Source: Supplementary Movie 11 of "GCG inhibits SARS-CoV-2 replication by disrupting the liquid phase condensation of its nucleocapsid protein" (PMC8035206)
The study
The authors ask whether N protein and RNA separate from solution into liquid droplets, which parts of N matter for this, and whether chemicals affect it. They work with purified proteins in glass-bottom dishes and with cultured cells.

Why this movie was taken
It is one of a set comparing full-length N with truncated versions under the same conditions. This one is the version lacking the C-terminal dimerization domain (ΔCTD). There are no cells: purified recombinant protein (20 µM), made in E. coli and fused to the green fluorescent protein mEGFP, is mixed with a 60-nt piece of viral RNA (100 ng/µl) labelled with the dye Cy5. Green reports the protein; the RNA channel is presumably shown in red, but the colour key is not given. Single panel, 32 frames; the red printed clock runs from 0 to about 31 min, about one frame per minute. No scale bar is visible in the frames checked.

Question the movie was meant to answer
How are the truncated protein and the RNA distributed in the solution, and does this change over time?

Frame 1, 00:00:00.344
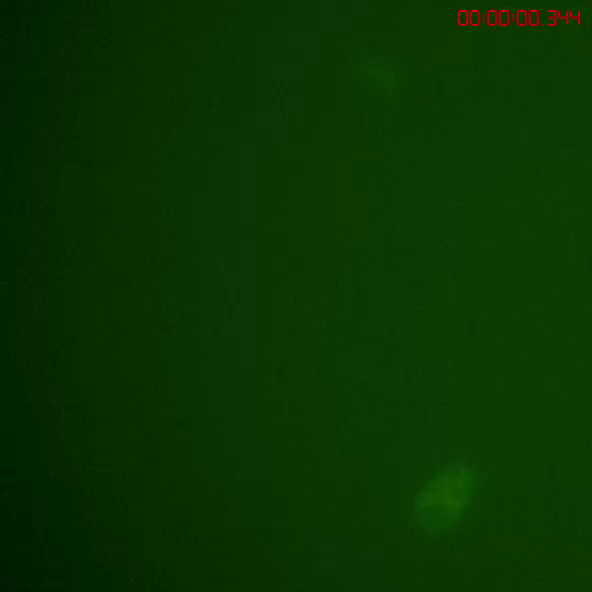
The nucleocapsid protein packages the coronavirus genome, and its parts offer several ways to grip RNA and other N molecules: a folded N-terminal RNA-binding domain, flexible, positively charged disordered stretches including a serine/arginine-rich linker, and a C-terminal domain that pairs two copies and also binds RNA. In other work, full-length N and RNA crosslink through many weak contacts and condense into liquid droplets. The protein here lacks the pairing domain, so it should be largely monomeric; it probably still binds the 60-nt RNA, but with fewer contacts to build a network. The experiment asks whether those remaining contacts suffice.

At the start, the mEGFP-tagged protein is mostly dispersed: its signal forms a smooth haze without round, sharp-edged droplets. The broad fall-off toward one side is probably uneven illumination rather than a protein gradient. Two blurred patches, one brighter and elongated, hold somewhat more protein signal; they could be out-of-focus aggregates or protein stuck to the glass, and their irregular outlines do not identify them as liquid droplets. The Cy5-RNA gives no distinct structure, so its partitioning cannot be judged. Complexes too small to resolve could exist, and one early frame cannot separate slow condensation from none.

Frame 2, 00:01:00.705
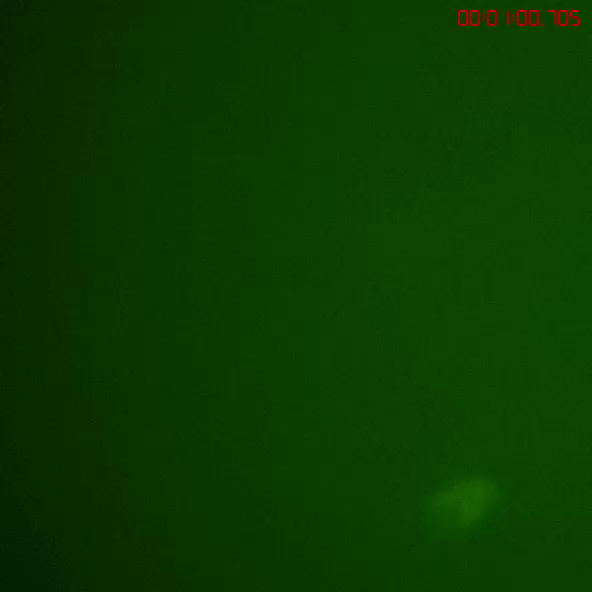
The ΔCTD protein stays dispersed through the first minute: its mEGFP signal remains a smooth haze with no resolvable droplets. The haze is about 13% brighter across the field, the opposite of what growing condensates would do by drawing protein out of solution. A shift in focus or illumination, or incomplete mixing, could explain the rise, so it need not mean more protein.

The brighter protein-rich patch has moved by about 3% of the field's width and its long axis has turned by about 20°, while the fainter patch is no longer visible. A stage shift would not turn it, so firm attachment to the glass looks less likely; a loose aggregate drifting and turning in the liquid, out of focus, fits better, though a focus change could also alter its outline. The patch does not round up, as a relaxing liquid droplet might, but blur hides its true shape. The Cy5-RNA still shows no distinct structure. One minute without droplets fits weakened crosslinking, but slow condensation remains possible.

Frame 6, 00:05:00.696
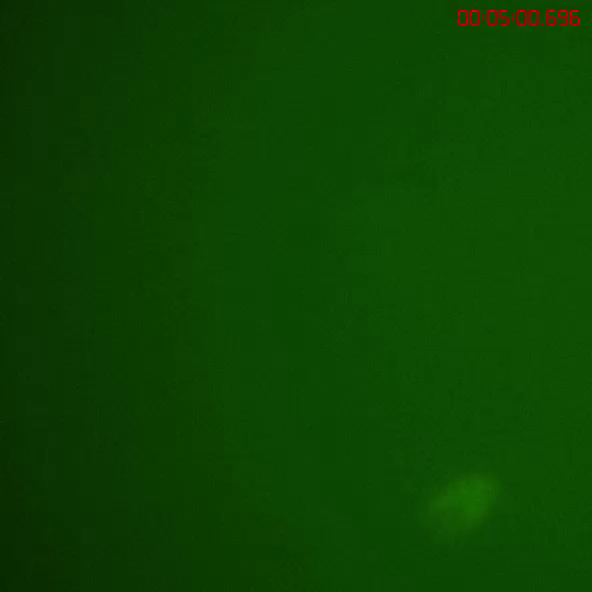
The ΔCTD protein remains dispersed through five minutes, with no resolvable droplets appearing or fusing. In the study's companion movie, full-length N with the same RNA already shows round droplets in its first frame and about two dozen by five minutes. The continued absence here fits a protein whose remaining RNA contacts are too few or too weak to build a network. It does not rule out small soluble protein–RNA complexes or later condensation.

The mEGFP haze brightens by about another sixth across the field, including far from the patch. Dispersed protein cannot multiply in this mixture, so slow mixing, adsorption to the glass, or focus or illumination drift are likelier causes; none can be singled out.

The protein-rich patch now stays nearly in place, with only small shifts and no clear growth, so a freely drifting aggregate looks less likely: after its early turn it has probably settled or caught on a surface. It keeps a blurred, uneven outline and shows no sustained rounding. The Cy5-RNA still forms no distinct structure.

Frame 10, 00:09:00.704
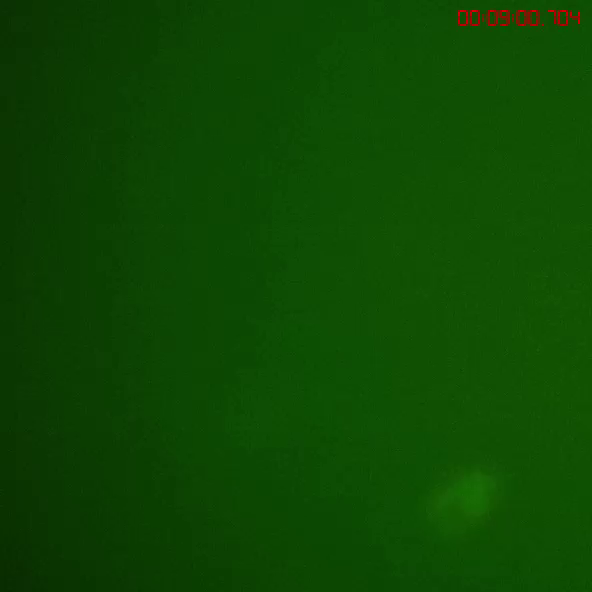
The ΔCTD protein remains dispersed at nine minutes, with no resolvable droplet anywhere. At these concentrations there are about four proteins per RNA (100 ng/µl of a 60-nt strand is roughly 5 µM), so several proteins could sit on one strand. Without the pairing domain, those small complexes probably have few ways to link to one another and stay soluble, too small to resolve here; the frames do not show the binding itself.

Two faint, blurred protein smudges pass through, one at six minutes on the dim side of the field and one at seven minutes at its edge, each gone a minute later. Droplets that had formed and settled should have persisted, so loose, out-of-focus aggregates drifting by fit better.

The mEGFP haze holds nearly steady, then is slightly brighter in the last two minutes. This rise is small, smooth and field-wide, so it again looks more like illumination, focus or adsorption than condensation. The protein-rich patch keeps its place, size and irregular shape, neither growing by drawing in protein nor rounding up. That strengthens the case for a settled or stuck aggregate over a fluid droplet. The Cy5-RNA still shows no distinct structure.

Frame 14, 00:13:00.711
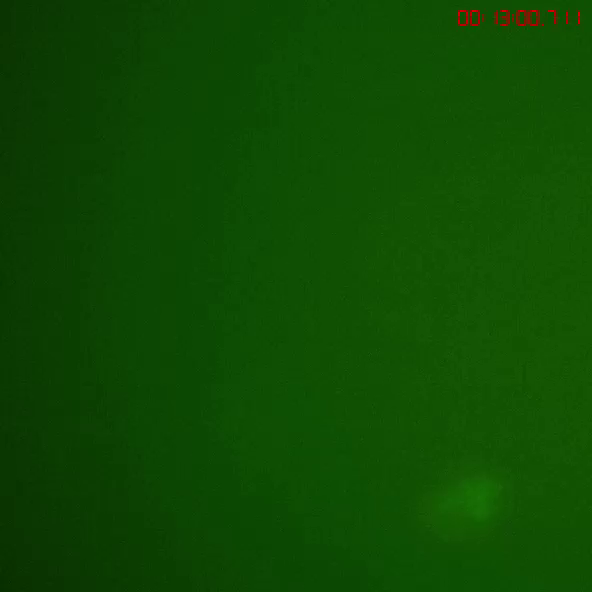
The ΔCTD protein stays dispersed through thirteen minutes, with no droplet appearing in the haze or beside the protein-rich patch. Slow encounters are an unlikely reason: at 20 µM, neighbouring proteins sit only about 40 nm apart, a distance a protein this size diffuses in far less than a second once mixed. More likely, contacts form and break without building a lasting network, leaving the mixture below its condensation threshold. A high barrier to starting droplets could look the same, so later frames still matter.

The mEGFP haze brightens by another few percent, on the dim and bright sides of the field alike, without becoming grainy. Condensation should instead make the signal patchy and drain the surrounding solution.

The patch stays in place, its edge slightly more diffuse and its core still uneven. A small focus drift explains this as well as slow loosening does, and it still does not round up. The Cy5-RNA shows no separate structure.

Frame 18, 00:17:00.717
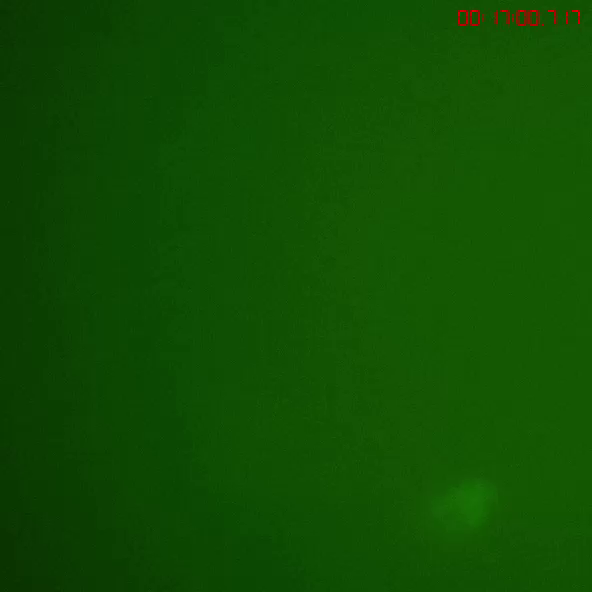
The ΔCTD protein still shows no phase separation at seventeen minutes: the mEGFP haze stays smooth, and no droplets appear. The high starting barrier I left open now looks somewhat less likely, because glass and existing aggregates often help condensates start, yet none forms beside the protein-rich patch. This is only suggestive, since the patch may have the wrong surface to seed a droplet. A mixture too weakly crosslinked to condense remains the simpler reading.

The patch holds its position, but its faint skirt is less extended and its uneven core changes shape slightly between minutes. This reverses the earlier blurring, so small focus shifts or a loosely held aggregate tilting fit better than steady loosening. It neither grows nor becomes a smooth sphere.

The haze is again slightly brighter, most clearly by the end of the interval, with no sign of solution depleted of protein. The Cy5-RNA still shows no distinct structure, so its distribution remains unresolved.

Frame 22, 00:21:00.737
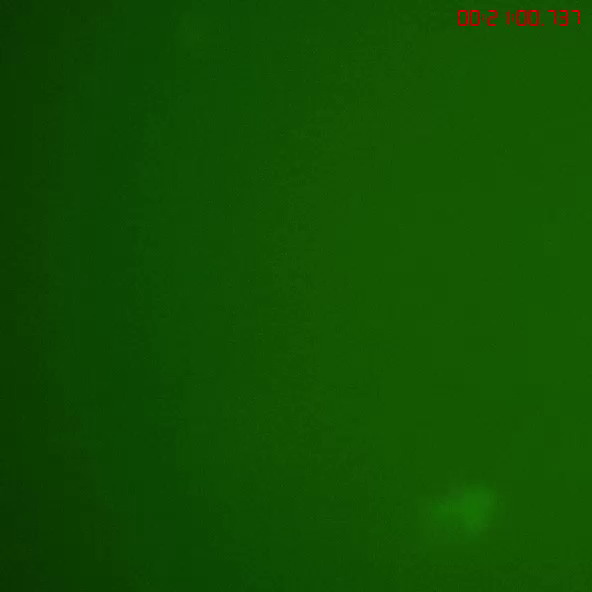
The ΔCTD protein remains dispersed at twenty-one minutes, with no resolvable droplets in the mEGFP haze. The haze brightens slightly again, with no loss of signal around the protein-rich patch. My earlier list of causes left out evaporation, which could slowly concentrate the solution. If it contributes, the mixture is being pushed toward condensation and still does not condense, but illumination or focus drift remain equally possible.

The patch nearly keeps its place, creeping by about 1% of the field's width, and keeps its approximate size while its outline varies from minute to minute. An aggregate loosely held at one point, wobbling or passing slightly through focus, fits better than a fluid droplet that is growing or relaxing; slow stage drift could explain the creep.

Another very faint, blurred smudge appears far from the patch in the latest frame only, much like those at six and seven minutes. It could be another aggregate drifting in out of focus, but one frame cannot show that it is a new condensate. The Cy5-RNA still shows no distinct structure.

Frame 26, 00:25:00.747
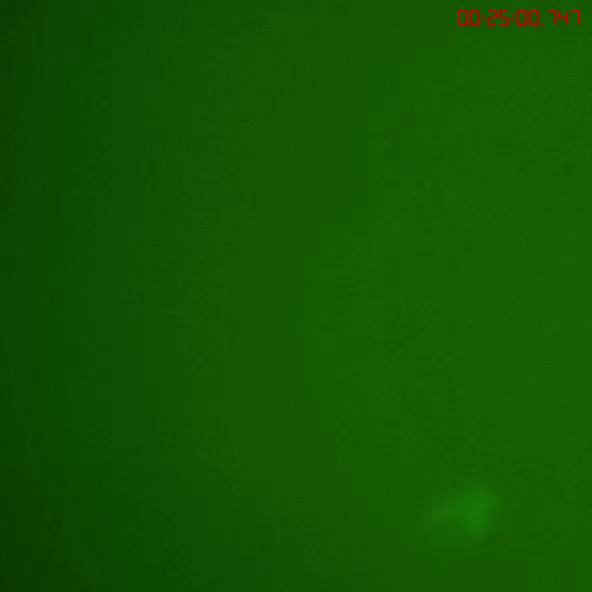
The ΔCTD protein stays dispersed through twenty-five minutes, with no resolvable droplets in the mEGFP haze. The tag is unlikely to restore the lost crosslinking: mEGFP is a variant engineered to suppress GFP's own weak pairing, so it should not stand in for the missing dimerization domain.

The faint smudge from twenty-one minutes is gone by the next minute and does not return. A growing condensate should have persisted or settled, so a passing out-of-focus aggregate fits better, as for the earlier ones.

The protein-rich patch keeps its place and irregular shape, with only minor changes in its blurred edge and no rounding. The haze brightens slightly again, including in the dim region far from the patch, without turning grainy; this continues the earlier drift and does not settle its cause. The Cy5-RNA still shows no distinct structure, so only the protein's dispersal is directly supported.

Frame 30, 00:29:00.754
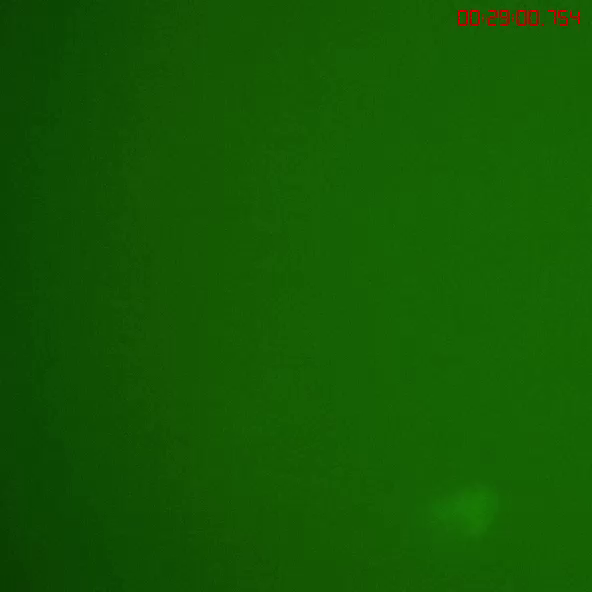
The ΔCTD protein stays dispersed through twenty-nine minutes: its mEGFP haze remains smooth, with no resolvable droplets. In the study's companion movie, full-length N with the same RNA covers over a third of the field with round, fusing droplets by this time. The contrast supports the C-terminal domain being important for condensation under these conditions.

One caveat concerns focus. If the blurred protein-rich patch sits on the glass, the focal plane lies off it, and tiny droplets settled there could be blurred from view. Extensive condensation should still produce blurred spots and drain the haze, as the dark solution between full-length droplets suggests; here the haze instead brightens slightly again, for reasons still unresolved.

The patch holds its place and irregular shape, its edge varying only a little, as before.

The Cy5-RNA still shows no distinct structure. RNA this short and dilute probably would not condense without the protein, so it is likely dispersed too, but that is inference.

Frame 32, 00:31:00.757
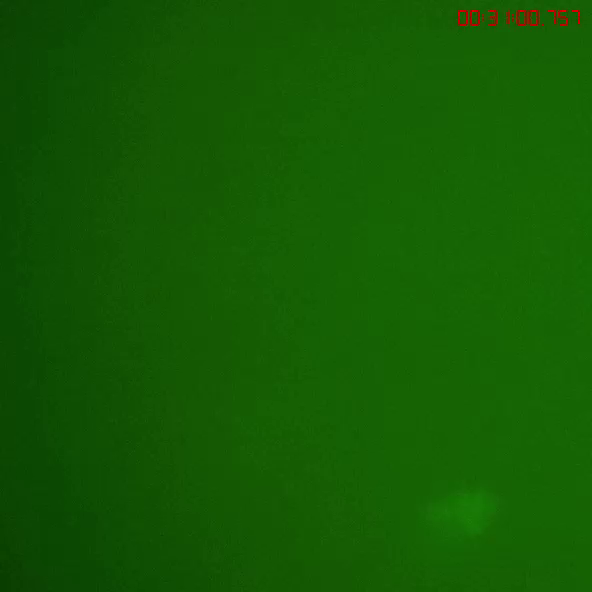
The ΔCTD protein ends the movie as it began, dispersed in solution: at thirty-one minutes its mEGFP haze is still smooth, with no resolvable droplets. Under these conditions, the remaining RNA-binding domain and disordered stretches probably do not crosslink protein and RNA strongly enough to condense. My notes leaned on lost pairing, but removing this domain also removes an RNA-binding surface, and this movie cannot separate the two effects.

The haze dims by about 1% at thirty minutes, across the whole field, then recovers. Evaporation or adsorption should not reverse within a minute, so illumination or focus fluctuation better explains this small change, though not necessarily the longer rise.

The protein-rich patch stays in place and its edge looks somewhat crisper, revealing an uneven, lobed outline without growth or rounding. That fits a held, solid-like aggregate better than a relaxed droplet. The Cy5-RNA shows no distinct structure to the end, so the movie supports dispersed protein but leaves the RNA's distribution unresolved.

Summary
The coronavirus N protein can condense with RNA when many weak contacts link the molecules into a network. This version lacks the C-terminal domain, which pairs N copies and also binds RNA. Its remaining RNA-binding domain and disordered stretches probably still hold the 60-nt RNA, but with fewer ways to crosslink.

The mEGFP-tagged protein is a smooth haze at 0 min and stays so through 31 min, with no resolvable droplets appearing, fusing or depleting the solution. The haze brightens about 1.8-fold on the display, fastest in the first five minutes, for unresolved reasons. One blurred, irregular protein-rich patch shifts and turns in the first minute, then stays nearly in place, creeping by about 2% of the field's width after 5 min without clear growth or lasting rounding, as a held aggregate would. A fainter patch is gone by 1 min, and smudges appear for single frames at 6, 7 and 21 min. The simplest reading is that the mixture stays below its condensation threshold, although a high barrier to starting droplets or unresolved small complexes remain possible.

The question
The movie answers partly. The truncated protein is broadly dispersed, apart from the one persistent patch, and does not visibly separate into droplets: the frames at 0, 5, 17, 25 and 31 min all show a smooth mEGFP haze. Its signal rises over time, but its distribution changes little. The weak signal in the presumed Cy5-RNA channel rises with the protein signal in patch and haze alike, so it carries no clear independent information; the RNA is probably dispersed too. Small droplets outside the focal plane could be missed.

In the companion movie, full-length N with the same RNA shows droplets from the first frame, bright in both channels and covering about 44% of the field by 31 min, so losing the C-terminal domain removes visible condensation here. Other work disagrees on how general this is: one study found that deleting the domain nearly abolishes droplets (PMC7737613), while another still saw condensates of a fragment lacking it, with a 17-nt RNA (PMC7820290). Exact construct ends, RNA and buffer may decide. This deletion also cannot separate lost pairing from lost RNA binding.

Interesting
First, the protein-rich patch persists without clear growth or rounding, and looks lobed when its edge is crisper near the end. It could be misfolded protein or a gel-like protein–RNA clump; I moderately favour a solid-like protein aggregate, since it shows no RNA signal beyond what accompanies haze of equal brightness. Photobleaching recovery, a separate Cy5 image and centrifuging the protein before mixing would test this.

Second, the haze brightens while the patch's excess over it falls by about a quarter. Stronger illumination alone should brighten both, so adsorption of this positively charged protein to glass, evaporation, or protein leaving the patch deserve consideration. The companion movie of the N-terminal domain alone has a haze that first dims, then brightens about threefold above its start, so slow brightening is not peculiar to this truncation and may come from the set-up. My confidence is low, because focus and display scaling could mislead. Fluorescent beads, mEGFP alone, passivated glass and a sealed dish would help.

Third, the fainter patch at the start and the smudges at 6, 7 and 21 min were each seen in one frame, at different places. They could be loose aggregates drifting through the focal region; confidence is low, since each was so brief. Faster imaging through depth would show whether they move, dissolve or settle, and light scattering would detect clusters too small to resolve.

